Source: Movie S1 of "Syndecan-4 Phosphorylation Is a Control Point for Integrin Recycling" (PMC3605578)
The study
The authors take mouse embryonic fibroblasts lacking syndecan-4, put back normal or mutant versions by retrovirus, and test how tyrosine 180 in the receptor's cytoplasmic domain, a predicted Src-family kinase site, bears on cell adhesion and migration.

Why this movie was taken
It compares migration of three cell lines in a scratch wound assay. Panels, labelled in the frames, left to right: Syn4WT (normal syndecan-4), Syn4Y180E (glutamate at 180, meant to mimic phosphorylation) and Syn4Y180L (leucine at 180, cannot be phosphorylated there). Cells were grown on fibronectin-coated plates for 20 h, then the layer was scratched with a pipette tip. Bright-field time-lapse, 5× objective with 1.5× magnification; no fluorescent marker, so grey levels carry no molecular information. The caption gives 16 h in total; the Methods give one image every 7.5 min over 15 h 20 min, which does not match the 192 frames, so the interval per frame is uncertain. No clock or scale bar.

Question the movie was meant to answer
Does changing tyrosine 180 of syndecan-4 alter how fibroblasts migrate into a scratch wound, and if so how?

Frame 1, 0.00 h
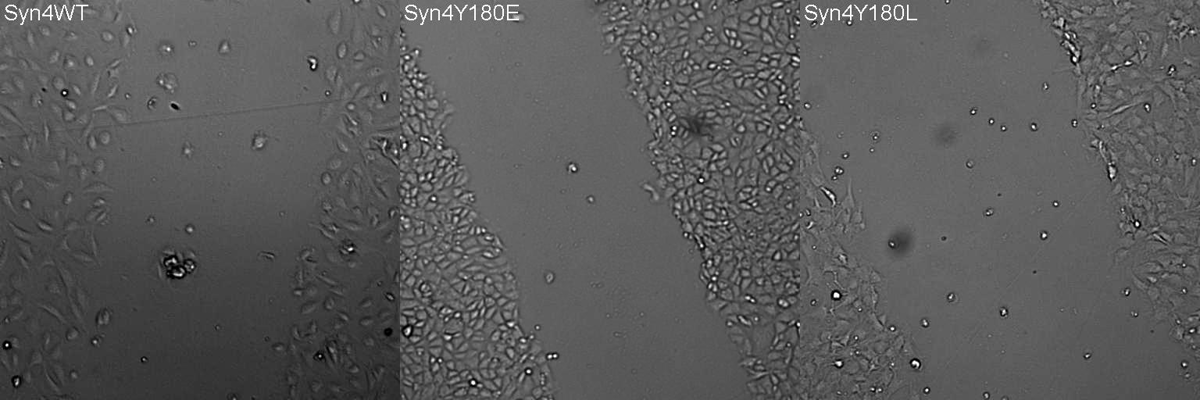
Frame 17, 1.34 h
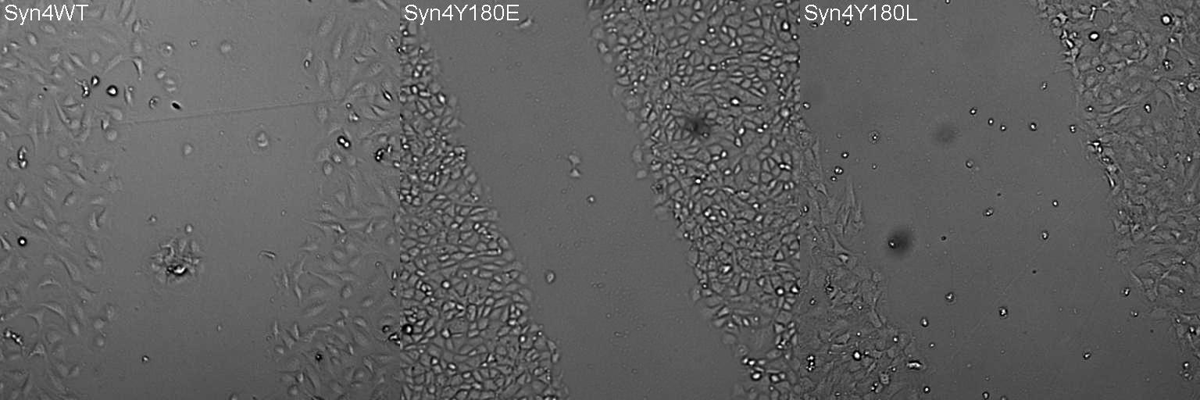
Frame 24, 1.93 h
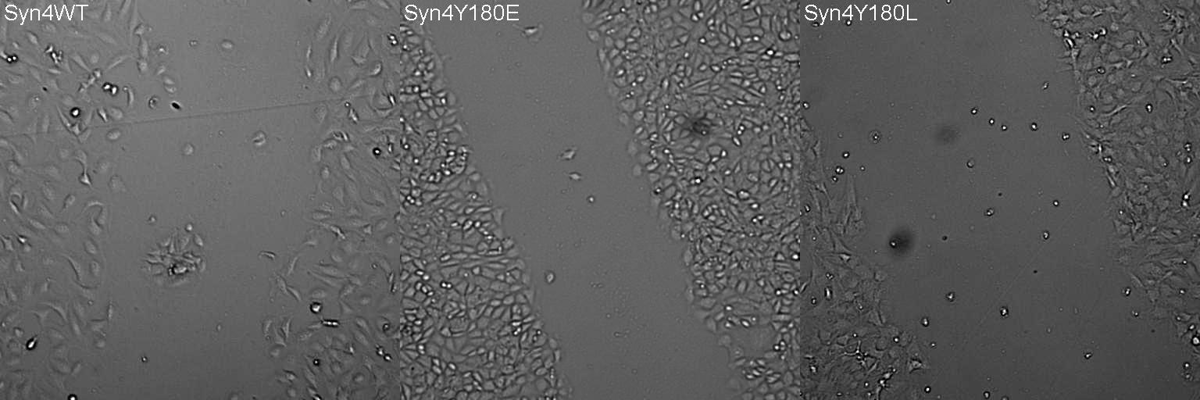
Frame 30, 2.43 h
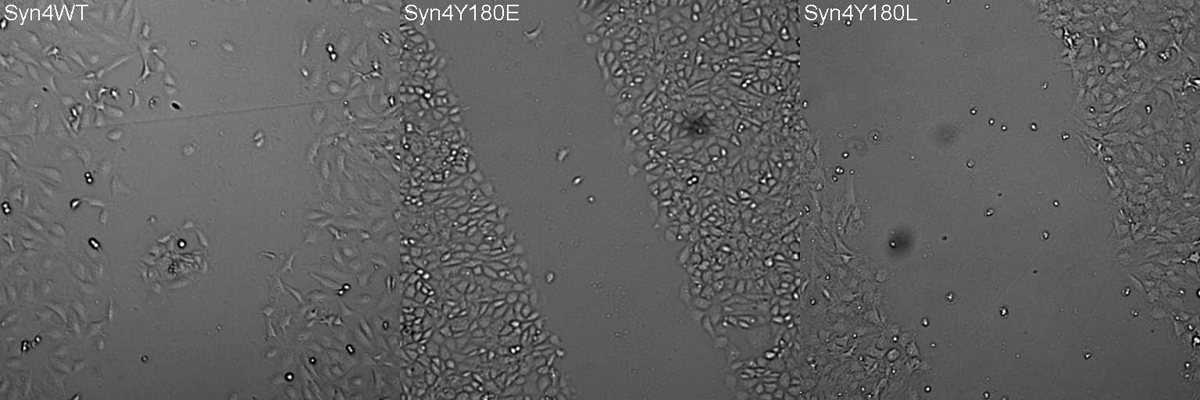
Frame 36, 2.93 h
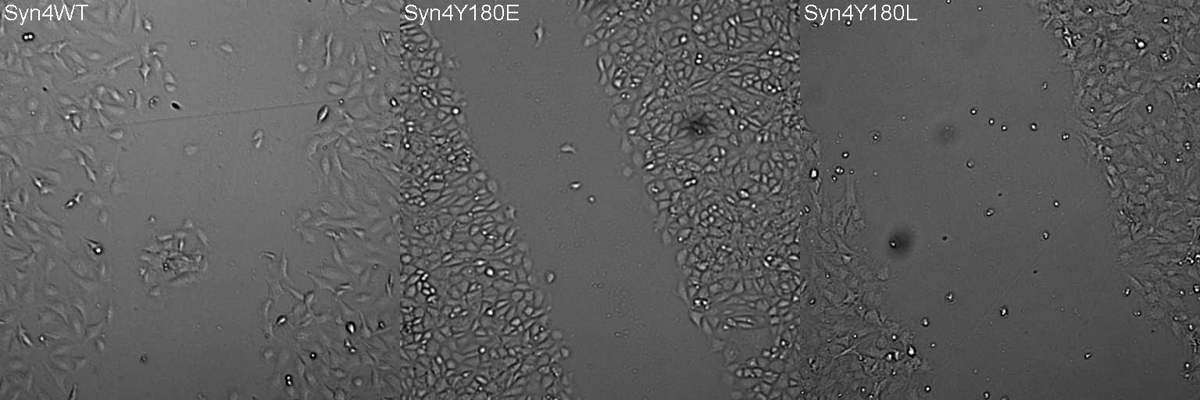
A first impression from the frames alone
Y180E fibroblasts migrate as an aligned, neighbour-keeping sheet, and the alignment outlasts closure. Frames and notes: compact Y180E cells become stretched along the closure axis several rows back, keep their neighbours, and stay aligned after the fronts meet. WT cells on the same matrix move more singly and in mixed directions. Inference: a matrix-receptor tyrosine may also affect cell-cell coupling or long-range traction. The background frames the site only in terms of adhesion and migration. Higher starting density in Y180E is the main rival explanation.

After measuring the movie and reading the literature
Mutant fibroblasts line up while closing a wound
In one filmed wound, fibroblasts carrying a phosphorylation-mimicking syndecan-4 gradually lined up with the direction of closure where the layer had been drawn out most, and kept their neighbours mainly because they drifted together, with no sign of stronger cell-to-cell coupling than in normal cells.

First, what is missing: there is one field per cell line, no second movie and no density-matched control. Whether tyrosine 180 causes what follows is untested.

The sighting itself is real. In Y180E, elongated bodies within 30 degrees of the closure axis rise from 242 of 622 to 600 of 1041; WT ends at 168 of 536 and Y180L at 122 of 395, both near the one third expected by chance. Two independent shape measures show the same rise. A fixed optical bias exists, notably in WT, but it cannot grow with time. One detail fails: the seam is not aligned. Rounder, nearly unordered cells lie there between two ordered flanks.

Neighbour keeping is also real, at 6% of 20,812 pairs separating or closing by more than 8 px against 25% of 2,860 in WT. The proposed meaning, changed cell-cell coupling, is not supported. Cells heading steadily into one gap keep their neighbours without holding on to them. Mean inward flow carries 67% of motion variance in Y180E and 25% in WT. With it removed, neighbour correlation is 0.135 in Y180E and 0.172 in WT. This holds after noise correction and without the WT island, and the test finds an added synthetic field. Y180E does exceed Y180L (0.059), so some local coupling or shared flow is present.

What sets the alignment? Across 90 space-time bins, order follows accumulated stretch along the closure axis (rho 0.77, partial 0.70) better than speed, strain rate or density. Sixteen of 38 bins no longer extending are still ordered, so shape seems retained where stretching has ended. The bins share one wound, and stretch also marks cells that began near the front, so causation is inferred.

Two results cut against a simple story. My straightness values separate Y180E from WT only modestly (0.86 vs 0.76 at coarse steps, near equal at single-frame steps), less than the paper's. And density matters: Y180E is twice as dense, and crowded WT pockets align slightly, although Y180E is higher at similar counts.

The paper reports the persistence in Fig. 2 and repeats it in NIH-3T3 scratches, Fig. S4F. I found no mention of alignment. The nearest opened paper, PMC4109844, already describes stretch-linked, retained elongation behind wound fronts in epithelial and tumour layers. What is left is a fibroblast, syndecan-4 case of it.

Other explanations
1. Density or confluence alone. For: Y180E is about 2x WT density; WT closure-axis order rises with local count to 0.18 (58 bodies). Against: at matched counts late Y180E is higher (9-11 neighbours 0.32 vs 0.08; 11-13 0.44 vs 0.18), Y180L about 0; within Y180E order falls with density (rho -0.41); raw correlation at 3-5 neighbours 0.70 vs 0.42. Not separable from genotype with one field each. Contributor very likely; sole cause about 25%.

2. Tyrosine 180 raises cell-cell coupling or long-range traction (first reader). For: Y180E exceeds Y180L in residual correlation (0.135 vs 0.059), so some coupling or shared local flow exists; raw correlation spans 160 px. Against: residual is not above WT, if anything below (0.135 vs 0.172; 2% of bootstrap draws put Y180E higher); fluctuations uncorrelated at 40 px and beyond; sparse Y180E cells already persistent. About 7%.

3. Individual inward polarity, or a signal from the front, without mechanical stretch. For: inward speed also correlates with order (0.42), up to 0.79 in late frames. Against: its partial correlation is -0.23 once stretch is included; seam cells are round. About 20%.

4. Optical relief. For: WT bias; weak 21-degree axis in bright Y180E bodies. Against: cannot grow with time and spare the seam. About 3%.

5. Cell-laid fibronectin guiding followers: no stain, untested. About 7%.

6. Clone effect. Cannot be excluded for alignment. Persistence itself was repeated by the authors in NIH-3T3 scratch assays (Fig. S4F).

These overlap, so the figures do not sum to one.

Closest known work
Nearest: PMC4109844 (opened by passages): DA3 tumour and MDCK monolayers under HGF/SF. Acceleration and strain rate spread back from the wound, cells elongate, coordination and directionality rise, and elongation is kept after the wave passes. Same: stretch-linked elongation, retained. Left as new here: the same pattern in syndecan-4 Y180E fibroblasts, its near absence in WT and Y180L fields, and the near-isotropic seam; all from one field per line with unequal density.

PMC3435317 (opened by passages): at closure front cells halt, shrink and round up, distant cells later. Resembles the rounder seam; different cells and stimulus.

PMC3605578 (source): same cells and movie; persistence, not alignment.

PMC12205308 (opened by passages): syndecan-4-null fibroblasts repel each other through EphA2; Y180E only partially restores EphA2 levels. Links syndecan-4 to cell contact but does not predict more cohesion in Y180E than WT.

PMC8478414 (not opened, abstract opening): confined rat embryo fibroblasts align radially at the boundary; lost with less contractility or adhesion.

PMC5990758 (not opened): density sets monolayer velocity.

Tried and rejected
- First velocity map: high Y180L correlation was stage jitter; discarded.
- My earlier view that alignment after closure needs no memory: narrowed, since order follows accumulated stretch more than current strain rate.
- Simple straightness as proof of higher persistence: at single-frame steps 0.40 vs 0.39 (36 frames) the lines are equal; only coarser steps separate them, modestly.
- WT order near -50 degrees as real: shared by round bodies.
- Residual correlation at 40 px and beyond: zero in all lines; repeated with tracks at shorter range plus a synthetic control.
- Tracking noise or the WT island as the reason for the residual result: noise correction and exclusion leave it unchanged.
- Poor WT contrast: degraded Y180E keeps its correlation (0.58 to 0.56).
- Alignment across the seam: rejected.
- Drift from faint E debris and the WT scratch line: unstable. One analysis stopped on a code error and was rerun.

